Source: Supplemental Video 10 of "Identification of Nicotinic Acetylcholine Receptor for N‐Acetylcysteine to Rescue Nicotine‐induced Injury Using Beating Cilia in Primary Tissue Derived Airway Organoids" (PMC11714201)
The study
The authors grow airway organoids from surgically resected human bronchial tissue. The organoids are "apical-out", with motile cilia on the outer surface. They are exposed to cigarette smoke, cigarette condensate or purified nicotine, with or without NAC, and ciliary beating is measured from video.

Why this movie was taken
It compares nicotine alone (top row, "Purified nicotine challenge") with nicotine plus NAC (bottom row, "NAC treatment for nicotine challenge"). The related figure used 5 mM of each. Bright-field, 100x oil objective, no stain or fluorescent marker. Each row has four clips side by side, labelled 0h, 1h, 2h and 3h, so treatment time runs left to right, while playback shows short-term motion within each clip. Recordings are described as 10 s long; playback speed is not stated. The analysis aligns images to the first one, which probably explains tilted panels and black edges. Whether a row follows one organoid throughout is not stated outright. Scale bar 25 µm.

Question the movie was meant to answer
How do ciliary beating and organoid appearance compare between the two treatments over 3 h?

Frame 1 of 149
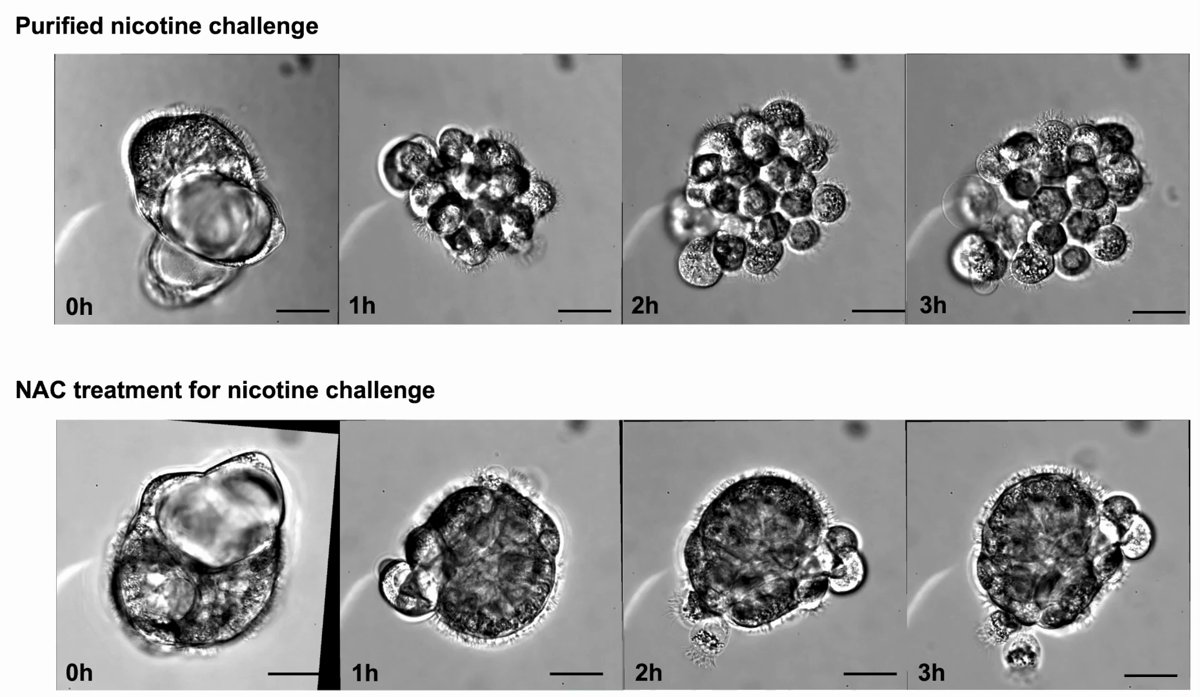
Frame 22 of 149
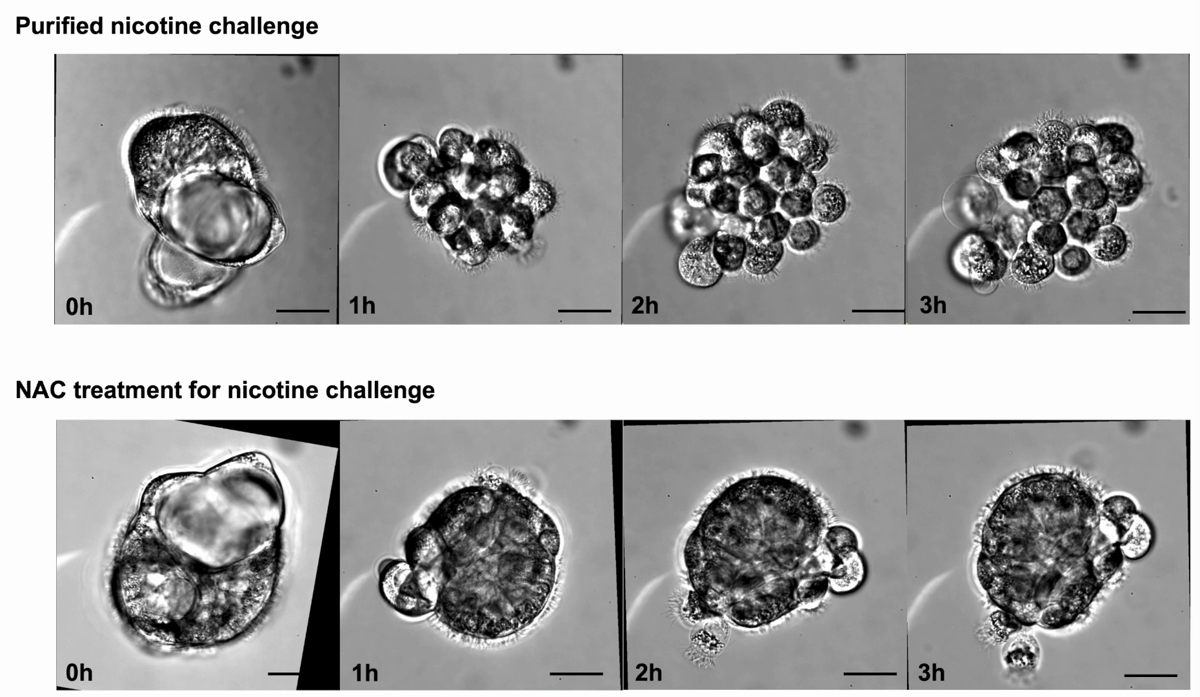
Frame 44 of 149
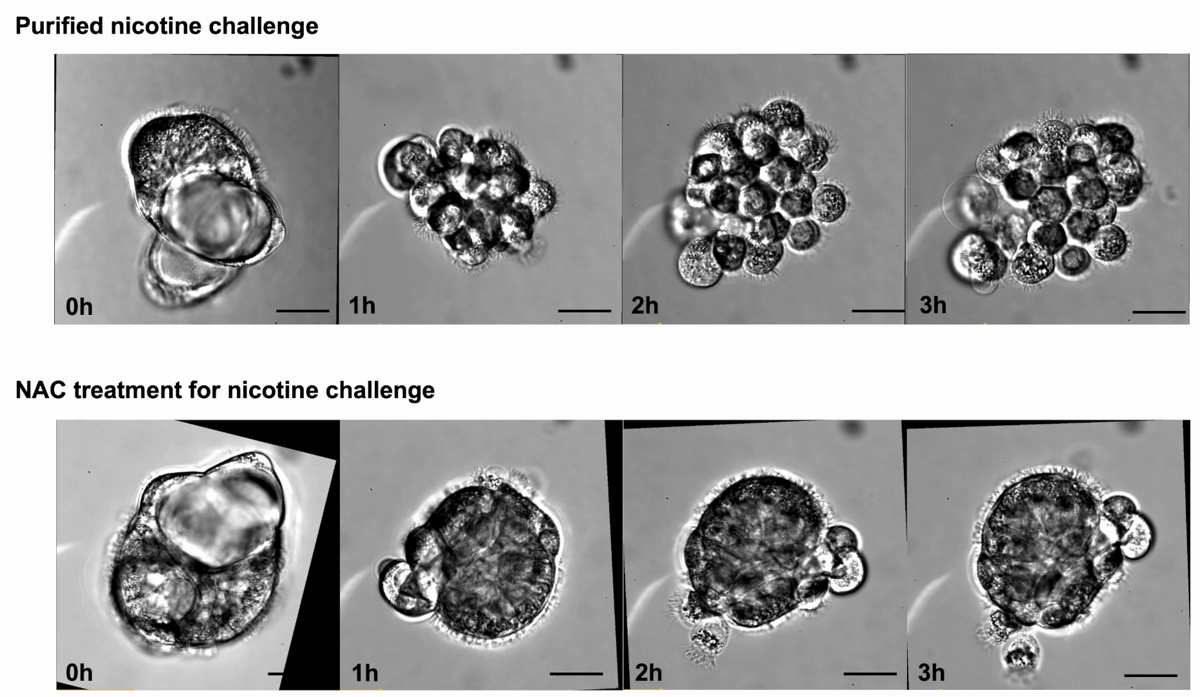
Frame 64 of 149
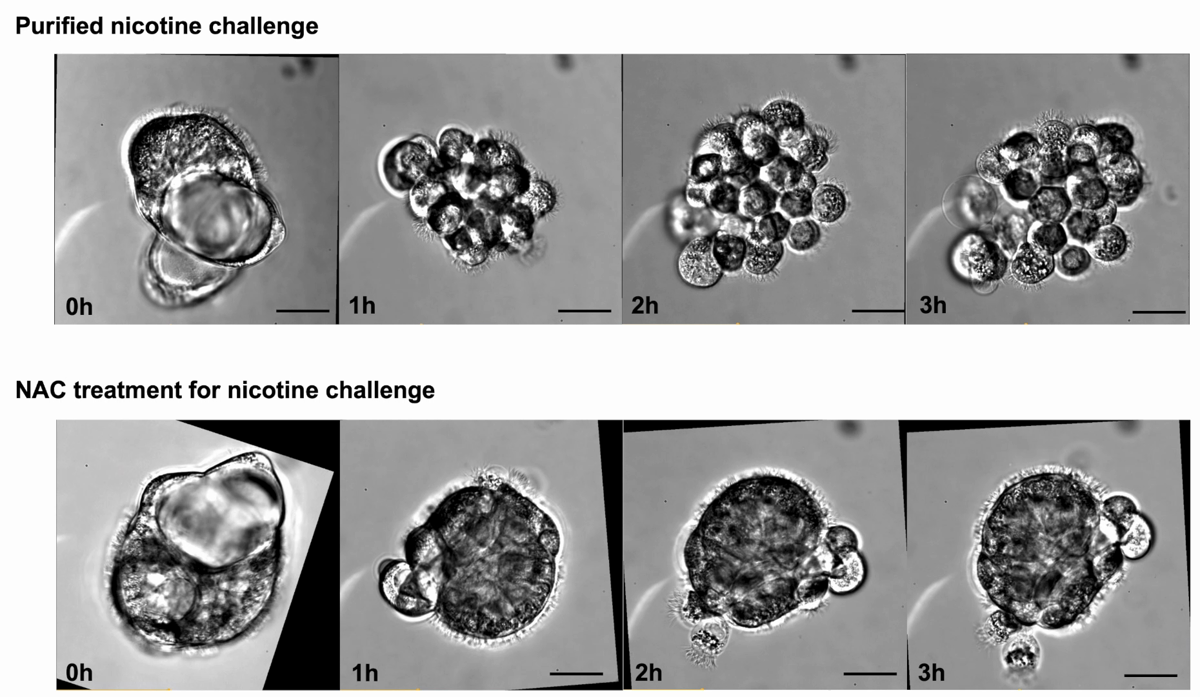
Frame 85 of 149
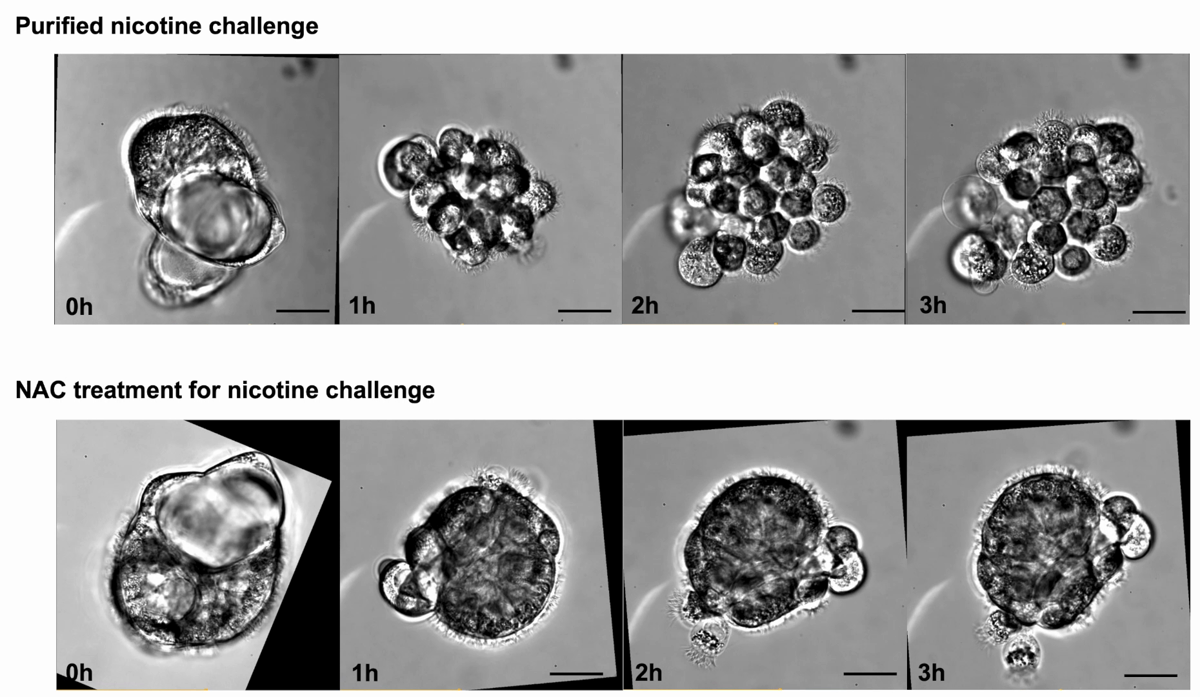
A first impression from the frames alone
Cilia stop cell by cell and stay on the cells. At 1h two marginal patches keep beating while sharply visible cilia on neighbouring rounded cells hold their pose. At 2h only faint movement remains, and at 3h the tufts are present and still. Uniform inhibition of dynein should slow all cells together, so this mosaic suggests a threshold failure in each cell, such as ATP, calcium or membrane integrity (inference). Loss of cohesion is already clear at 1h while some cilia still beat. Rounding therefore does not require complete ciliary failure, and rounded cells can still power cilia.

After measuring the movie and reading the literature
Nicotine-exposed airway cilia stop in patches
In one human airway organoid clip taken one hour into nicotine, some patches of cilia still beat beside motionless but intact cilia, and by three hours all the cilia tufts measured were still; why they stop is not known.

What cannot be tested comes first. The movie has no ATP, calcium or membrane marker, sampling is too slow for beat frequency, and cells cannot be followed between hours. I did not test whether sharp, still cilia already existed at 0h.

What is seen is a mosaic. In the 1h nicotine clip, of eight edge regions measured, four beat, two sharply visible tufts are still and two on one cell are intermediate (maps). The still tufts change no more than static cell bodies. Synthetic shifts limit movement to under about 0.1 pixel in three of three tufts tested, and the 50 ms exposure would blur a fast beat. At 2h five of eight regions are at noise level; at 3h four of four tufts are present and still. The observation is confirmed for this one organoid clip per time point.

The onset is less sharp than it looks. Active edge windows fall from 44 of 181 at 0h to 22 of 160, 0 of 178 and 0 of 207, but 108 of 181 were already still at 0h, partly because of a smooth cyst. Organoids given NAC alone also have gaps between beating arcs. Patchiness before treatment may therefore contribute.

The first reader proposed a threshold failure in each cell. Four apparent cells were profiled, chosen for visible activity. Two are mixed: an isolated 2h cell has fast clumps on opposite sides of a still rim, and a 1h bottom cell twitches at a few points. Two are uniform: one wholly still and one moving all round. That is too few, with overlap, focus and passive dragging unresolved, to decide between whole-cell and partial failure. The dynein argument is inference.

Three of five other movies opened show patchy residual beating, under adiphenine or condensate, though still cilia beside beating ones were seen, by eye, only with adiphenine. Patchy failure is thus not specific to nicotine. Rounding and arrest are separable, on one organoid each: a lumpy untreated adiphenine-control organoid beats at 2h, and 10 mM adiphenine arrests an organoid that stays cohesive.

The paper plots the population decline (Figs 2B and 3), not the mosaic, in what I read; its hand-picked beating area may explain why its 1h trace is nearly flat while this clip still has beating patches (inference). The nearest opened paper reports persistent beating on distorted epithelium and an active-area measure. What remains is a new case of a familiar kind, of modest interest.

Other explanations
1. Aliasing makes beating cilia look still: about 3%. Fast beating would blur in 50 ms, and neighbouring regions in the same clip decorrelate.
2. Whole-cell all-or-none failure: about 35%. For: 2 of 4 profiled cells are uniform. Against: 2 of 4 look mixed, but an overlapping second cell, out-of-focus cilia, or dragging by a beating neighbour (1h bottom cell) could produce this.
3. Patchiness mostly present before treatment (non-ciliated or already immotile areas): about 20%. For: 108/181 still windows at 0h and gaps in NAC-alone controls. Against: the still areas at 0h include a cyst, active windows fall to 0/178 and 0/207, and at 1h the still tufts are visibly ciliated.
4. Different organoids at each hour: open. It would undo the time course, not the mosaic within a clip.
5. General cytotoxicity or pH from 5 mM nicotine: plausible, inference only; salt form and pH were not found in the passages read. Compatible with the best explanation.
(2 concerns the scale of failure and 5 its cause, so these are not exclusive.)

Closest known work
Nearest opened: PMC3602288 (opened in part), mouse tracheal cultures with pneumococci. Same: distorted epithelium and altered cell shape with persistent beating; 'active area' as a surrogate for the percentage of cells beating. Differs: bacteria, beat frequency stays normal, no still-beside-beating mosaic in the passages read.
PMC12224850 (opened in part): human cultures, e-cigarette aerosol with 5% nicotine lowers beat frequency. Same: motile cilia coverage considered. Differs: 10-day exposure; the method detects only motile cilia.
PMC10527713 (opened in part): stored nasal brushings. Same: immotile cilia recorded and beat pattern assigned per cilium or group. Differs: no toxicant; median 0% immotile at 3 and 9 h.
PMC6052543 (abstract only): reversible ciliostasis by salt in porcine lung slices; no mosaic in the abstract.
PMC11714201 (source, passages and figures): population decline only.
Left as new: the direct view of still, intact cilia beside beating ones under acute nicotine, and the tentative mixed cells (2 of 4). Ten searches over titles and abstracts cannot show that older ciliary-toxicology papers lack it.

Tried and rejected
Beat-frequency comparison by spectra: rejected, sampling too slow and uneven. Top-pixel amplitude falling from 23 (0h) to 4-8 (2h fast spots) as proof of weakening: not used, since clump size, focus and optics confound it. 2h top and 2h-3h interior signal as beating: rejected, lag-1 about 0.8. NAC-row values as clean ciliary activity: rejected, edges and jitter. Angular profile of the 1h right cell: misplaced ring, numbers not used. Window count at 2h (0 of 178 active) as total arrest: rejected, misses small clumps seen in a check. Not run: stillness of sharp 0h cilia, cell identity between hours, compression test, region-by-region stillness in other movies.

